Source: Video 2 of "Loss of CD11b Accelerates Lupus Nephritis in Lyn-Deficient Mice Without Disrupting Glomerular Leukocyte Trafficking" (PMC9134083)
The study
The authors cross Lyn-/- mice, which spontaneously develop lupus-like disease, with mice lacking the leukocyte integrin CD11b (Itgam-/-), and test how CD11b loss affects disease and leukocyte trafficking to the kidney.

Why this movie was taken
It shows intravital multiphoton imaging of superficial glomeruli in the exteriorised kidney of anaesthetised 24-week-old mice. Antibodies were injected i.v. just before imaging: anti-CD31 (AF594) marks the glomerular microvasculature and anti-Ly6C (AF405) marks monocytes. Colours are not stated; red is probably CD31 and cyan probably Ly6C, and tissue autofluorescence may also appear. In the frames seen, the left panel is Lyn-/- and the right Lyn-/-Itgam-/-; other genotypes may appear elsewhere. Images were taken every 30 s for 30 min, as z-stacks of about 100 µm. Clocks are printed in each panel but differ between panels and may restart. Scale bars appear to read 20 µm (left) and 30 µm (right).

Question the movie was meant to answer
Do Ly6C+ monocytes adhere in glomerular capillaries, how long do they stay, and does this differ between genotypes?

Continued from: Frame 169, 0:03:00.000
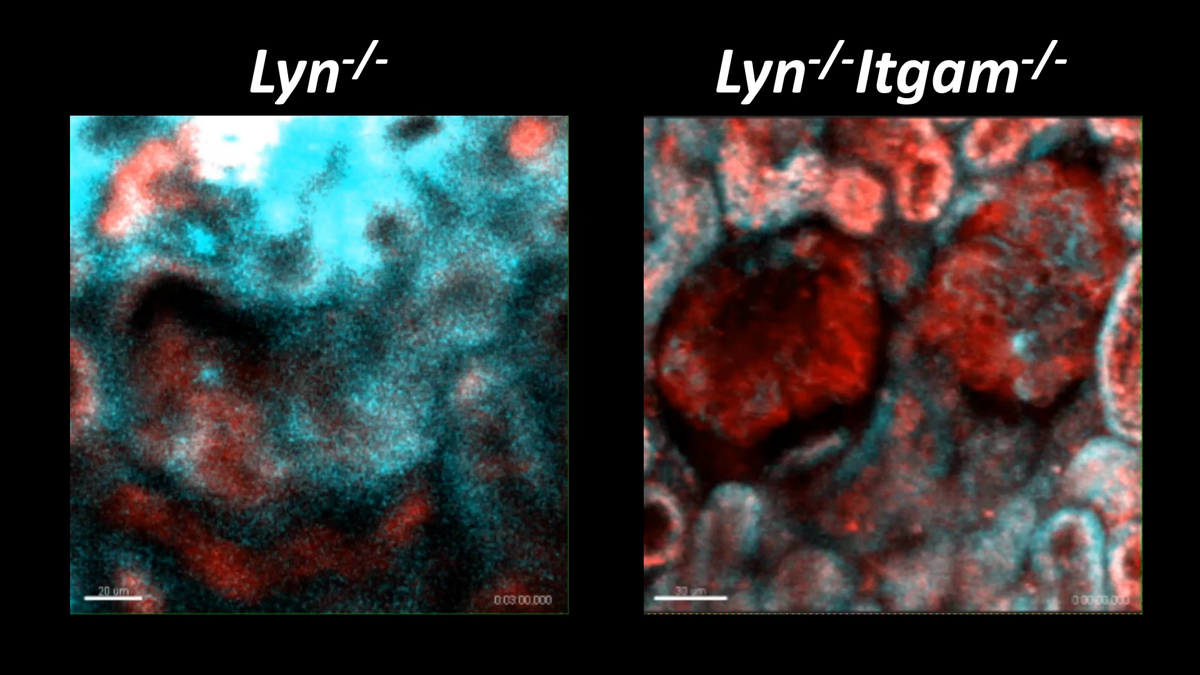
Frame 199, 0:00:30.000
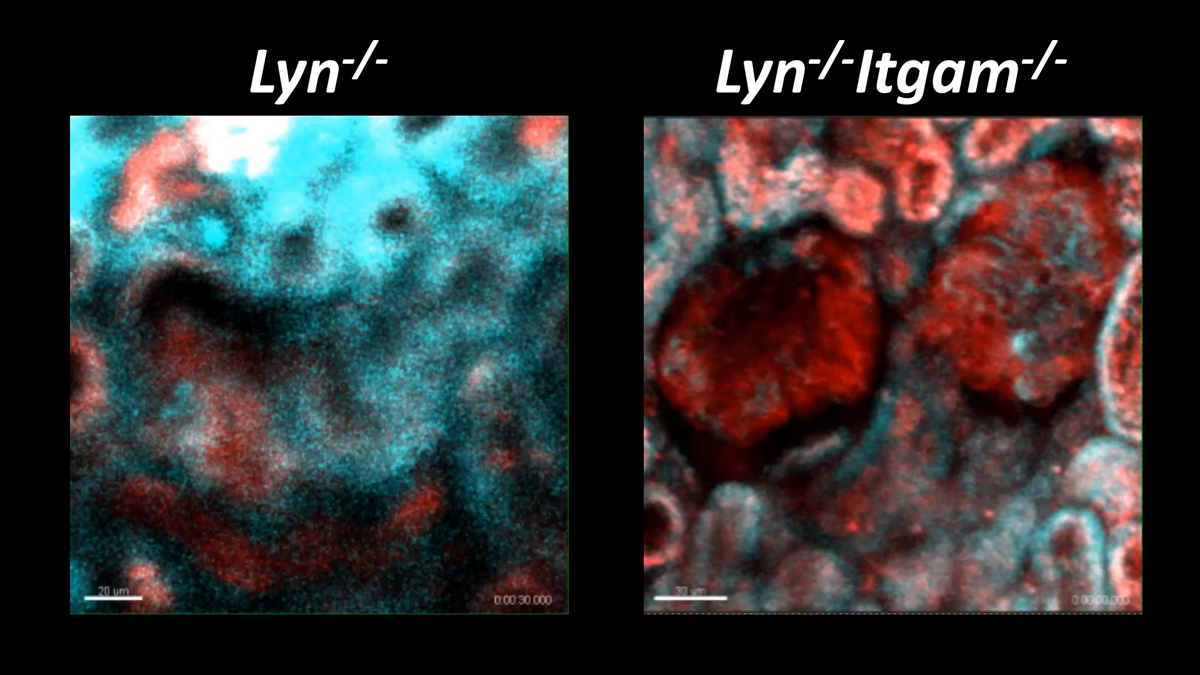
A monocyte in the Lyn-/- glomerulus is probably crawling along its capillary while still attached to endothelium. Relative to the tissue, the Ly6C-positive cell moves about 14 µm from its 3:00 position by 0:30, roughly 5-6 µm/min, in unequal steps: about 5 µm by 2:30, little until 1:30, then about 6 µm by 1:00. Such stop-and-go movement fits integrin-dependent crawling, not blood flow, and the tuft around it keeps its form. It fades to a faint patch at 0:30, more likely through a slight focal change than sudden detachment. Counting from 4:00, it is retained for about 3.5 min; if it is also the cell held deep in the tuft from 12:00 to 5:30, its stay is about 11.5 min. The descending clock suggests it was really travelling the other way, toward that deep site.

Outside the tuft, a compact Ly6C-channel body persists from 3:00 to 0:30, moving only with the tissue. It lies more than 100 µm from the spot seen only at 4:30, so the two are unrelated. It is an arrested cell or, in this strongly autofluorescent area, an autofluorescent structure.

The Lyn-/-Itgam-/- panel remains frozen, so these times cannot be compared between genotypes.

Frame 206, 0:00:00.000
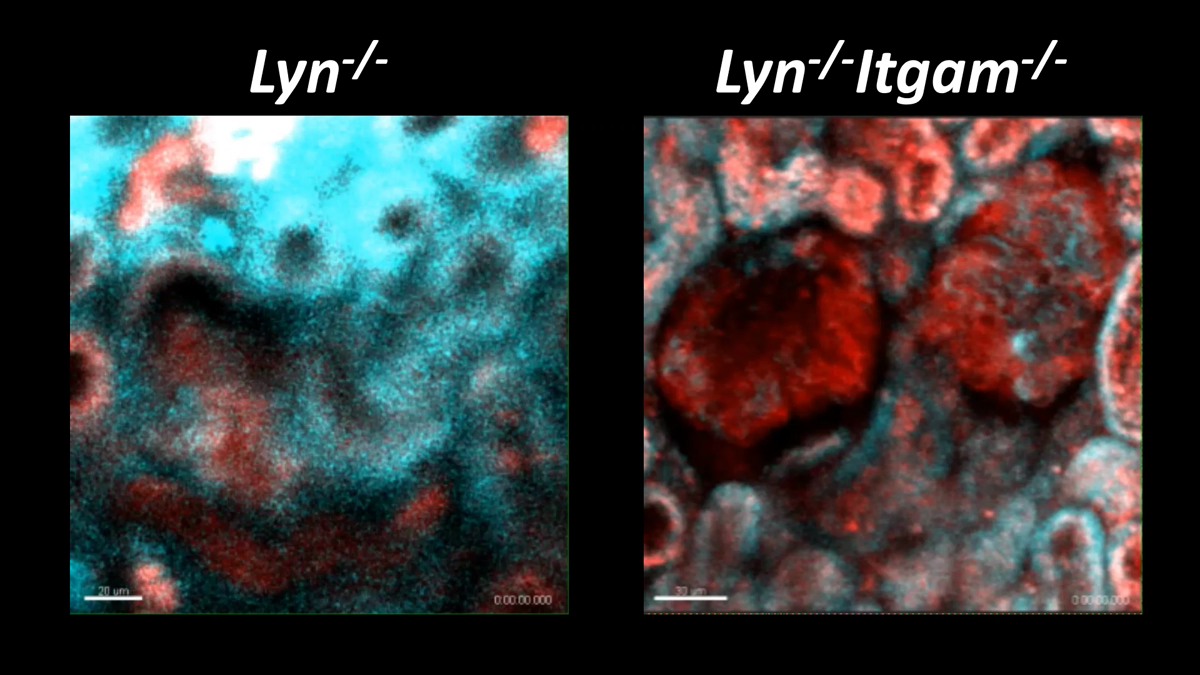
The Lyn-/- glomerulus hardly shows the crawling monocyte any longer: the faint Ly6C-positive patch left in its capillary lobe at 0:30 weakens further and almost blends into the pale tuft background at 0:00. Because it had already been fading, and the tuft's texture and the dark round profiles nearby change slightly together, a small depth shift explains this better than detachment. The compact body outside the tuft stays bright and in place, so it is either firmly arrested or not a monocyte at all.

The Lyn-/-Itgam-/- panel remains frozen at 0:00 and adds no retention time. Ly6C-positive signal is still present at the upper cell's site where that record stops, so the roughly 9 min stay is a minimum whichever way the clock runs. Overall, monocytes probably adhere for minutes in both glomeruli, some crawling and some parked, with CD11b dispensable for some prolonged retention. So few cells, seen at shifting depths, cannot show whether its loss changes typical dwell time.

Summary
Glomerular capillaries filter plasma, and their endothelium can hold passing monocytes through integrins and their ligands. In lupus-like disease, immune complexes can prolong that contact. Both clocks descend in 30 s steps, so if they are true time the film plays backward; durations hold either way.

In Lyn-/-, a Ly6C-positive cell, probably a monocyte, was distinct at the tuft margin from 13:30 to 11:30, with a streak in its loop at 14:30 and 14:00, and was missing at 11:00. A second stayed deep in the tuft from 12:00 to 5:30, almost motionless. A third was visible from 4:00 to about 0:30 and moved roughly 18 µm relative to the tissue. Faint spots at 5:00 and 4:30 bridge the second and third, so they are probably one monocyte; in clock order it crawled about 35 µm and then arrested.

In Lyn-/-Itgam-/-, one tuft kept a Ly6C-positive pair in one lobe while focal depth changed around it: the lower cell from 9:30 to about 2:30, the upper from 9:00 to 0:00. The neighbouring tuft held cells only briefly, one of them moving about 5 µm in 1 min. The right panel then froze, adding no information.

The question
The movie answers this partly. Monocytes probably do adhere: single cells stay for minutes, far longer than free transit through a capillary loop, and some crawl. Lyn-/- stays were 2-3 min and, for the second and third cells, 6.5 and 3.5 min, or about 11.5 min if they are one cell (left clock 12:00, 5:30, 4:00, 0:30). The Lyn-/-Itgam-/- pair lasted at least about 7 and 9 min (right clock 9:00, 2:30, 0:00), so CD11b is not required for prolonged retention if these are monocytes. Other cells there lasted 1.5-2.5 min (pole, 8:00-6:30) and under 1 min (6:00). The genotype comparison is not answered: there are too few cells and glomeruli, depths shift, and records of 15.5 and 9.5 min are shorter than the roughly 17 min mean stay reported in uninflamed glomeruli [PMC10909409]. In earlier work, CD11b blockade shortened glomerular stays without preventing adhesion [PMC5742122], which a few cells could neither confirm nor refute.

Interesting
1. The Lyn-/- deep cell seems to switch between crawling and arrest: about 15 µm/min between 5:30 and 4:00, slower on average from 4:00 to 0:30, and almost none between 12:00 and 5:30. Crawling from 4:00 to 0:30 is fairly certain; the link to the arrested cell is moderate, because the 5:00 spot is faint. Tracking in the full z-stack would settle whether it is one cell, and imaging immune deposits live would show whether it stopped on one.

2. Adjacent Lyn-/-Itgam-/- tufts differ: one retains the pair while its neighbour holds cells only briefly. Local immune deposits or adhesion ligands could create retentive sites, and LFA-1, VLA-4, CX3CR1, mechanical trapping or clumped antibody could do the holding. Persistence is fairly certain; the mechanism is unknown, and depth differs between tufts too. Staining the same glomeruli for IgG, C3, ICAM-1 and VCAM-1, and acute blockade of each integrin with a flow tracer and isotype control, would separate these.

3. Ly6C-channel signal is diffuse across the Lyn-/- tuft, and a compact body stays outside it from 5:30 to 0:00. Ly6C is also found on some mouse endothelium and on neutrophils, so the diffuse signal could be endothelial and some "monocytes" could be other cells; autofluorescence is equally possible. Confidence is low. Unstained controls, a monocyte reporter such as CX3CR1-GFP or CCR2-RFP, and Ly6G co-labelling would decide.

